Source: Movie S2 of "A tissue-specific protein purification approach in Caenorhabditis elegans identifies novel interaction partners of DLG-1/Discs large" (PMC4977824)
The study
The authors develop a way to purify protein complexes from chosen tissues of the nematode Caenorhabditis elegans, and then examine some of the proteins found. One is MAPH-1.1 (gene F32A7.5), previously uncharacterised in the worm.

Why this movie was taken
It is one of several live recordings of MAPH-1.1 in different tissues; this one shows the hypodermis (the worm's outer epithelium). GFP was inserted by CRISPR/Cas9 at the start of the worm's own maph-1.1 gene, so the grey signal reports GFP-tagged MAPH-1.1 made from its normal locus. No other marker is shown and no treatment is mentioned. Single panel, spinning disc confocal, 60x objective; the black corners appear to come from rotating the image. The paper gives 1 or 2 frames per second; the printed clock runs from 00:00 to 02:00 over 241 frames, which fits minutes:seconds at 2 frames per second. No scale bar is visible; the animal's stage is not stated for this movie.

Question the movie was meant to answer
Where is MAPH-1.1 found in living hypodermal cells, and how does its distribution behave over time?

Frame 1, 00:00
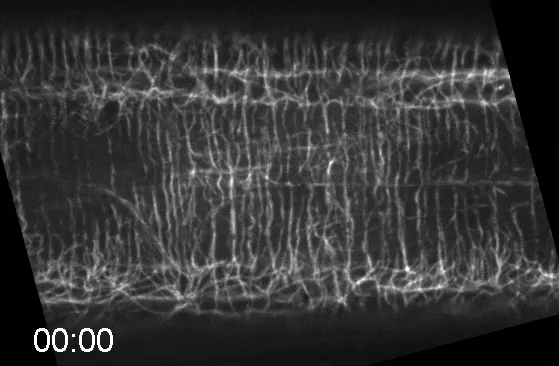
The hypodermis is a thin epithelium, mostly the large syncytium hyp7, that secretes the cuticle and links the body-wall muscles to it. In other work, its microtubules are largely non-centrosomal: ordered circumferential bundles run where the sheet thins over the muscle quadrants, and a looser meshwork fills the lateral cytoplasm beside the seam cells [PMC4608005, PMC7755398]. They support tissue organisation and the integrity of the cuticle barrier.

Here endogenous MAPH-1.1 already decorates an extensive filament network, with little diffuse signal between the strands. Many strands run roughly parallel across the worm's long axis, brighter longitudinal tracts and a dense meshwork flank this array, and a second set of parallel strands begins beyond one band. That band therefore probably marks thicker cytoplasm in a ridge between two muscle quadrants. The architecture strongly suggests microtubules; this movie has no tubulin marker, but later work uses the same tagged protein to display hypodermal microtubule bundles, with new microtubules growing largely along existing ones [PMC7755398]. Many strands are therefore probably bundles rather than single filaments. A faint oblique bundle and a fine longitudinal line could be hypodermal filaments or nearby neuronal processes.

MAPH-1.1 lies along the strands rather than only at tips. Half-second sampling can now test whether the strands are stable or grow, shrink and slide.

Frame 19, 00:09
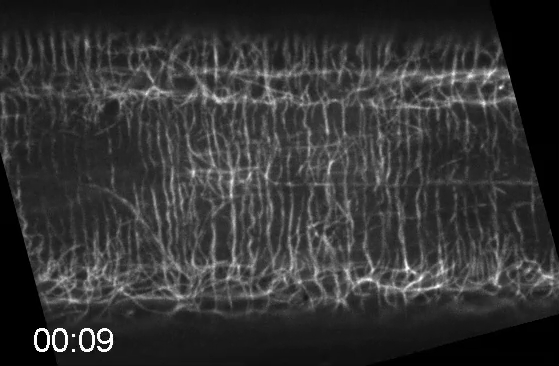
MAPH-1.1 stays on a network that is steady in one region and mobile in another. Most of the parallel circumferential strands keep their positions and spacing for nine seconds, so they are probably held in place, perhaps by attachment to the cortex. In the flanking meshwork, strands bend and re-route. Toward the middle of one flanking band, an angular strand relaxes into a smooth arch that joins a bright longitudinal tract. Nearby, a bright stretch where circumferential strands meet the band dims and opens into looped strands. A hooked strand within the array also fades.

The label follows whole curved lengths, with no obvious tip-only comets, which favours binding along the lattice. Long filaments that bow and loop fit microtubules pushed by motors or by their own growth in roomier cytoplasm, although I cannot separate sliding from growth and shrinkage here. Slight focal drift could explain some fading, but not the changed paths beside stationary neighbours.

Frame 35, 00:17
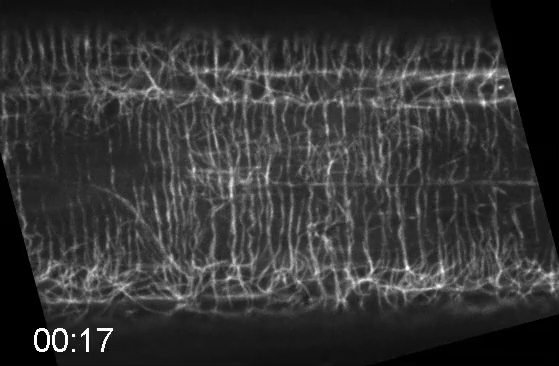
MAPH-1.1 continues to mark a lasting framework while individual filaments remodel within it. Most circumferential strands, the oblique bundle and the fine longitudinal line keep their courses, so these parts persist well beyond the bending in the flanking bands. The bundle's steadiness fits either anchored hypodermal filaments or a neighbouring neuronal process.

At the foot of the oblique bundle, strands converge on a crossing at the outer longitudinal tract, which brightens to a peak near 00:15 and stays bright. Overlap of several filaments there, perhaps held by crosslinkers or motors, is simpler than new MAPH-1.1 recruitment. Just inside it, a hook already present where the array enters the band sharpens, and a curved strand above it gradually takes on a sharper kink. A kink developing between apparently fixed ends suggests compression or a sideways pull, probably from motors or filament growth against an attachment, though neither is visible. Farther along that band, a bright diagonal crossing gives way to a finer mesh, and an open loop fills with crossing strands. Dimming at crossings could mean unbundling, filament loss or a small focus shift, rather than MAPH-1.1 detachment.

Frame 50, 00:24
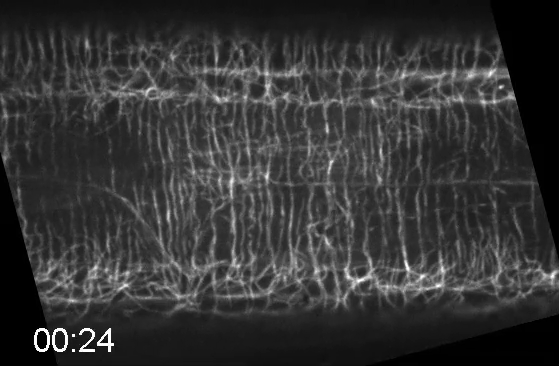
MAPH-1.1 follows filaments around tight curves while the circumferential array around them stays largely fixed. In the flanking band opposite the foot of the oblique bundle, a small loop that has sat on the inner longitudinal tract since the start of the recording becomes rounder and more distinct. It could be one sharply bent filament held at its ends, or crossing strands that together outline a ring. Labelled signal around the whole curve supports lattice binding, and the loop's survival shows that tight curves can last tens of seconds.

At the foot of the oblique bundle, the bright crossing on the outer tract dims after about 00:20, so the overlap there loosens without the bundle itself moving. The bundle keeps its course, but its lower half resolves into roughly parallel strands with a gap between them. It therefore probably contains several filaments, although a small focus change could contribute; this does not settle whether it is hypodermal or neuronal. The kinked strand and hook near its foot persist, so sharply bent filaments can last several seconds without visibly straightening.

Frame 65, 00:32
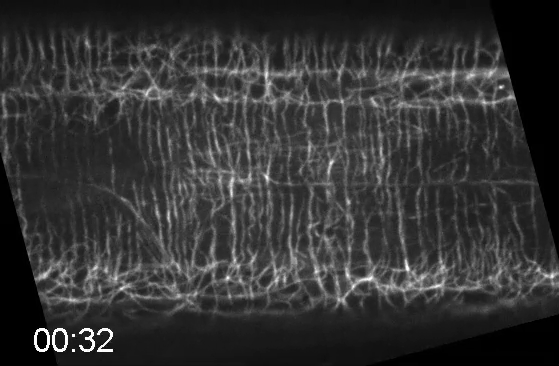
MAPH-1.1 shows a bright stretch of filament changing which neighbours it runs into. In the flanking band beside the oblique bundle, but well along from its foot, a bright stretch first continues as a hook into a circumferential strand. Over about five seconds the link to that strand weakens, while a straight diagonal from the outer edge of the band becomes the stronger continuation. The two courses then make a gentle arch, close to the one that formed here by 00:09. Both routes are visible together for several seconds, so two overlapping filaments exchanging prominence explain this at least as well as one bent filament springing straight. The label stays bright throughout, so the path changes without obvious loss of MAPH-1.1.

The small ring in the opposite band persists, so that tight curve does not relax on this timescale. The circumferential array is mostly steady but not rigid: near the oblique bundle a slanting strand bends into an arch rising from the band, and farther along a zigzag strand fades into weaker waves. These strands are probably less well anchored, although focus could account for some dimming.

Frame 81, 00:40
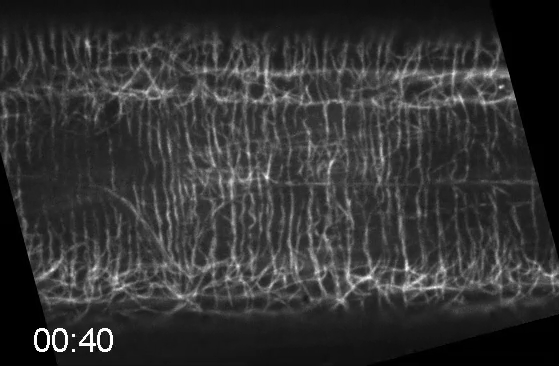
MAPH-1.1 traces filaments being drawn together again at the foot of the oblique bundle. Over about four seconds, strands continuing from the bundle into the flanking band converge more clearly on the crossing at the outer longitudinal tract, which brightens moderately, as it had near 00:15. Filaments probably grow or slide into this junction and overlap there, perhaps zippered by crosslinkers or gathered by motors. More label from overlap is simpler than new MAPH-1.1 recruitment, though a small focus change could contribute.

Beside the bundle, the arch that had formed from a slanting strand stays in place as a long curve running toward the same band, while its upper end separates into fainter strands. It could be sliding or changing partners, but no free tip is clear enough to decide. In the opposite band, the small ring widens and its centre clears, but its outline stays closed, so the curve opens out without coming apart. Most circumferential strands still keep their places, supporting local remodelling against an anchored framework rather than movement of the whole epithelium.

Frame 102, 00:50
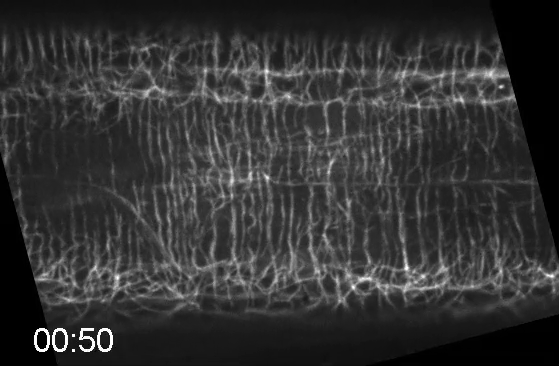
MAPH-1.1 shows that filament gatherings in the hypodermis can be temporary. The crossing at the foot of the oblique bundle brightens to a sharp peak near 00:44, stays bright for about five seconds, then dims and loosens into separate strands. Crosslinkers or motors probably let go, or filaments slid or shortened away; a slight focus change could add to the dimming.

Beside the bundle, the long arch loses its lower sweep, leaving the straight circumferential strand next to it as the clearest continuation of the curved strand above. The filament may have swung into line with the array, or shrunk while its neighbour stayed; no clear tip decides between these. Farther along the same band, a bright diagonal bows and ends as a small closed loop. In the opposite band, the ring first stands out as a round loop, then its upper side draws up into a low peak while its lower side becomes faint, so the same curve is being deformed, probably by the strand that joins its top. Most circumferential strands again hold their places, so the exchange remains local.

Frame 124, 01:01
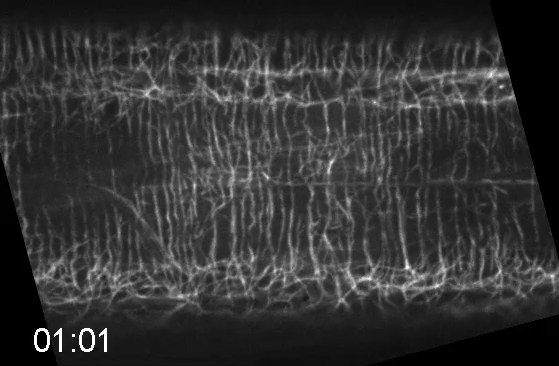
MAPH-1.1 shows filaments gathering again at a site they had recently left. At the foot of the oblique bundle, the loosened crossing on the outer longitudinal tract brightens over roughly the second half of the interval, as a straight longitudinal strand leading into it becomes clearer. This recurrence fits an attachment or crosslinking site that filaments enter and leave, but crossings throughout the bands brighten and dim by similar amounts, so chance overlap of moving filaments or a slight focus change explains it equally well. The bundle itself keeps its course.

Farther along the same band, the small closed loop opens within a few seconds into an arched diagonal, probably as a bent filament is released or one of two overlapping strands moves away. In the opposite band, the peaked curve on the inner tract rounds up again: the ring there has changed shape without disappearing. Its long life favours a curve held by local attachments. Most circumferential strands hold their spacing, so turnover within the bands leaves the overall pattern intact.

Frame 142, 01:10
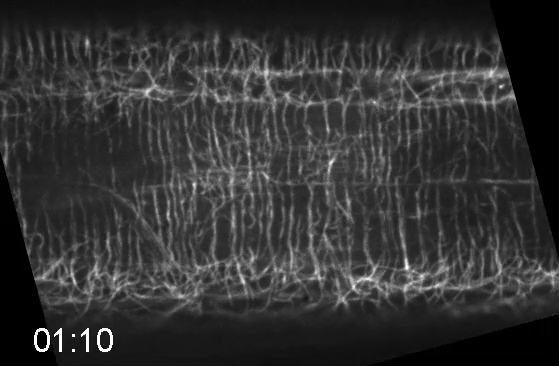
MAPH-1.1 shows the gathering at the foot of the oblique bundle loosening once more. Over several seconds the bright crossing on the outer tract dims modestly, and the straight strand leading into it gives way to more separate, curved strands. Weak crosslinks or motors could let filaments leave repeatedly, although ordinary shuffling of overlaps or a small focus change would look similar.

Elsewhere filaments become straighter. Farther along that band, a short bright stretch extends into a straight strand crossing the mesh, its lower end nearly fixed; the filament probably grew or slid along this line, or swung into focus. In the opposite band, well away from the ring, a diagonal that already spans the two longitudinal tracts becomes straighter, so the tracts can be bridged by filaments under little visible bending. The ring itself stretches along the tract and opens on one side, while strands concentrate at its other edge as a brightening junction. The circumferential array largely holds its spacing, and the signal shows no general loss over these seconds.

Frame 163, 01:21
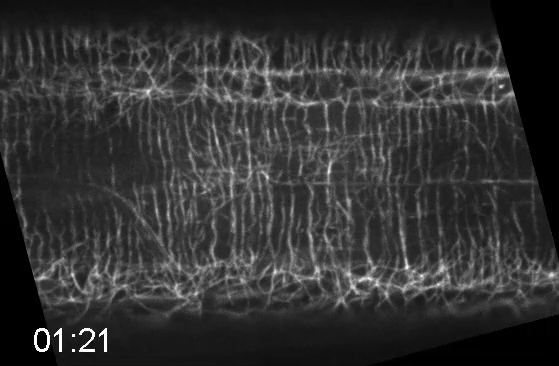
MAPH-1.1 shows filaments gathering near, but not exactly at, the earlier crossing by the foot of the oblique bundle. From about the middle of the interval the brightest points lie just inside the outer longitudinal tract and a little farther along it, while the former crossing brightens only slightly. Gathering at shifting points favours filaments overlapping as they move through a crowded zone over a single fixed anchor, although several weak attachments would also fit and a focus change could contribute.

Farther along the band, the recently extended straight strand shrinks to a short bright segment within about six seconds, then fades into the mesh. The filament probably depolymerised, or slid or tilted out of focus; no tip can be followed clearly enough to decide. In the opposite band, the straight diagonal between the two tracts dims for a few seconds and then reappears bowed, still spanning them, so the bridge buckles or is replaced along much the same course. The junction at the edge of the former ring strengthens with radiating strands, so some gatherings outlast others. Most circumferential strands still hold their places.

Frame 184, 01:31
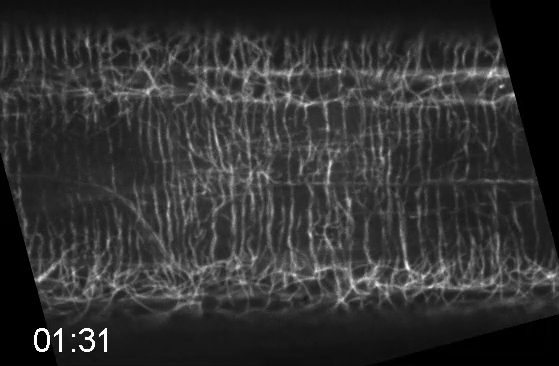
MAPH-1.1 shows the gathering near the foot of the oblique bundle opening out, while filaments farther along the same band become more aligned. At the foot, the bright points just inside the outer tract fade over several seconds and strands spread into a fan of gently curved filaments, although they still converge nearby. Filaments probably slide or swing apart while some hold on them remains. Alongside, a strand running from the foot along the inner edge of the band becomes smoother and more continuous.

Farther along, bright clustered crossings weaken as a longitudinal tract strengthens beside them, which suggests filaments being bundled lengthwise by growth, motors or crosslinkers; a small focus change could contribute. In the opposite band, the junction at the edge of the former ring is at its brightest early in the interval and then dims only slightly, with a clearer diagonal strand meeting it, so this gathering outlasts those at the foot. Curled strands sharpen locally within the circumferential array, but most of its filaments hold their places.

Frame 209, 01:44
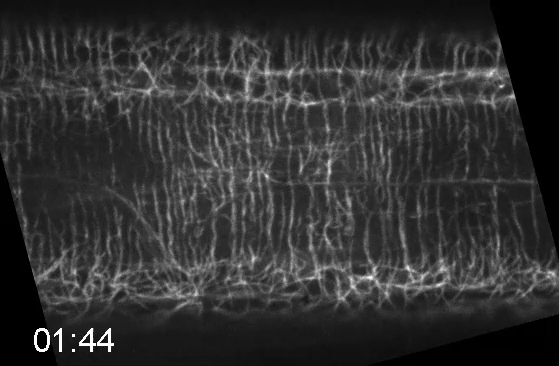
MAPH-1.1 shows filaments gathering at another point near the foot of the oblique bundle. The fan tightens over the second half of the interval into a bright junction with strands radiating from it, while the smooth strand along the band's inner edge breaks into fainter pieces. Filaments may be redistributed from that strand into the junction, but I cannot follow one making the move. This junction lies a little farther along the outer tract than the crossing that was bright earlier, by more than the spacing between neighbouring circumferential strands, so the zone as a whole collects filaments but no single anchor is needed.

Beside the bundle, the slanting strand left from the arch keeps its course, while its link to the circumferential strand below becomes fainter; two overlapping strands separating would explain this. Farther along the band, the longitudinal tract becomes less continuous and bright crossings return, so the lengthwise alignment I noted was temporary. In the opposite band, a transverse strand bridging the two tracts strengthens. Most of the circumferential array persists.

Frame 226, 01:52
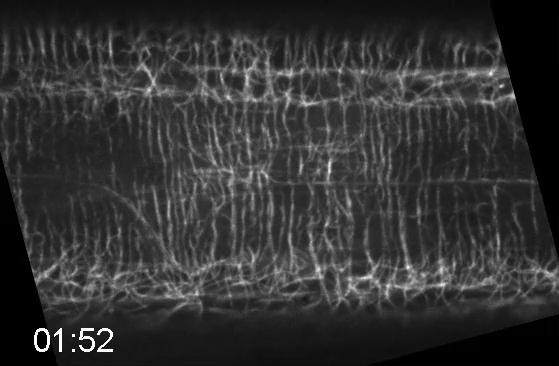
MAPH-1.1 shows the latest junction near the foot of the oblique bundle weakening but not dispersing. It is brightest near 01:45, dims noticeably by about 01:51, and stays recognisable while strands around it shift, so filaments probably exchange through the site rather than all leaving together; a small focus change could add to the dimming. The strand along the band's inner edge, which had broken up, reappears as a smooth arch rising from the foot. Its loss therefore need not have fed the junction, as I suggested; it may simply have bent or moved out of focus.

Farther along that band, a bright arched stretch loses its longitudinal course, and steeper strands come to cross the band in line with the circumferential array. Filaments may have swung round, or shrunk as others grew; no clear tip decides between these. In the opposite band, the transverse bridge and a bright diagonal crossing persist. Most circumferential strands also keep their places, and the label shows no general loss over these seconds.

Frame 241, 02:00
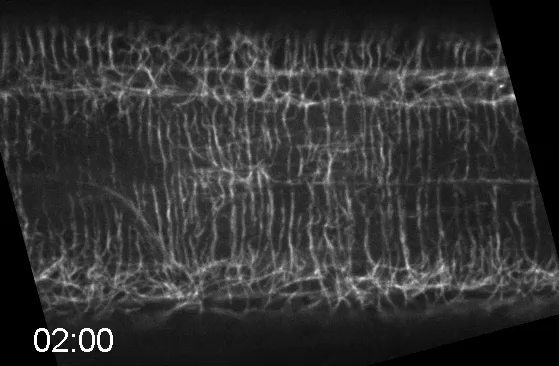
MAPH-1.1 shows filaments converging near the foot of the oblique bundle once more before the recording ends. The junction farther along the tract recovers from its dip while the original crossing also brightens, and the smooth arch still rises beside them. Label therefore spreads over several neighbouring points rather than one lasting gathering.

Other gatherings loosen. In the opposite band, the bright diagonal crossing opens after the first few seconds into a peaked outline whose arm stays labelled, probably as overlapping filaments slide apart, though a small focus change could contribute. Farther along the first band, a bright cluster just beyond the steep strands disperses into finer crossings.

Most circumferential strands still hold their places; roughly 85 to 90 percent of those present at the start lie where they began. Over two minutes, MAPH-1.1 has marked whole filament lengths without obvious tip comets, and total signal falls smoothly by only about 8 percent, as mild bleaching would produce. This favours association with a microtubule lattice whose bundles are held in place in the array and rearranged in the bands. Steady label on a fixed strand does not show whether the microtubules within it, or the MAPH-1.1 molecules on them, are being replaced.

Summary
The hypodermis supports its thin sheet with a filament network, almost certainly non-centrosomal microtubules, and MAPH-1.1 coats it throughout the two minutes. A circumferential array forms a lasting framework: roughly 85 to 90 percent of strands present at 00:00 are in the same place at 02:00. In the flanking bands, filaments bend, cross and separate over seconds. One tight loop, present from the start, rounds up by 00:24, widens by 00:40, flattens and rounds again by 01:01, then opens after about 01:08 into a bright junction. Around 00:32 a bright stretch changes which strands it joins. Near the foot of the oblique bundle, strands gather and loosen repeatedly, brightest near 00:15, 00:44, 01:02, 01:20 and 01:45, at points that shift along the band. Motors, growth and release from attachments probably drive these changes, but no motor, crosslinker or clear filament tip is visible, and small focus shifts could add to some brightening and dimming. Local rearrangement within a steady array would let the epithelium keep its organisation while its cytoskeleton stays adaptable.

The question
The movie answers this partly. Location is clear at the filament level: MAPH-1.1 lies along whole strands of the circumferential arrays and bands, with little diffuse signal (00:00, and still at 02:00). Its behaviour is clear in outline: the overall pattern persists, total signal falls only about 8 percent, consistent with mild bleaching, and labelled filaments rearrange locally (compare 00:24, 01:01 and 01:31). There is no tubulin marker here, but in later work the same tagged protein displays hypodermal microtubule bundles, and new microtubules grow largely along existing ones [PMC7755398]. A fixed strand can therefore hide growth within it. This movie cannot show whether individual MAPH-1.1 molecules exchange. The same study's photobleaching recording of hypodermis can: bleached strands recover from about 45 to 50 percent of their signal to about 75 to 80 percent within 100 seconds, half of that gain in the first ten, in the same places. So much of MAPH-1.1 turns over on strands that stay put, though that recovery alone does not separate rebinding from microtubule replacement.

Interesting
First, filaments gather repeatedly near the foot of the oblique bundle. I am confident that they come and go, but crossings elsewhere in the bands fluctuate as much and the bright point moves, so a special anchoring site is only one possibility. Imaging tubulin with candidate anchors such as gamma-tubulin, NOCA-1, PTRN-1 or hemidesmosome proteins, in z-stacks to exclude focus shifts, would test it.

Second, the array changes less than the bands, but the difference is one of degree. It is clear between the array and the band beside the bundle's foot, and slight for the opposite band. Anchoring, crosslinking or cytoplasmic thickness could cause it. Photobleached marks on tubulin and MAPH-1.1 would compare sliding and turnover in each region, and removing MAPH-1.1 would test whether it contributes to stability.

Third, the oblique bundle and fine longitudinal line keep their courses throughout. They could be neuronal processes beside the hypodermis, meaning the movie samples MAPH-1.1 in two tissues, or stable hypodermal bundles. My confidence in either is low. A neuronal membrane marker or tissue-specific MAPH-1.1 degradation would decide.

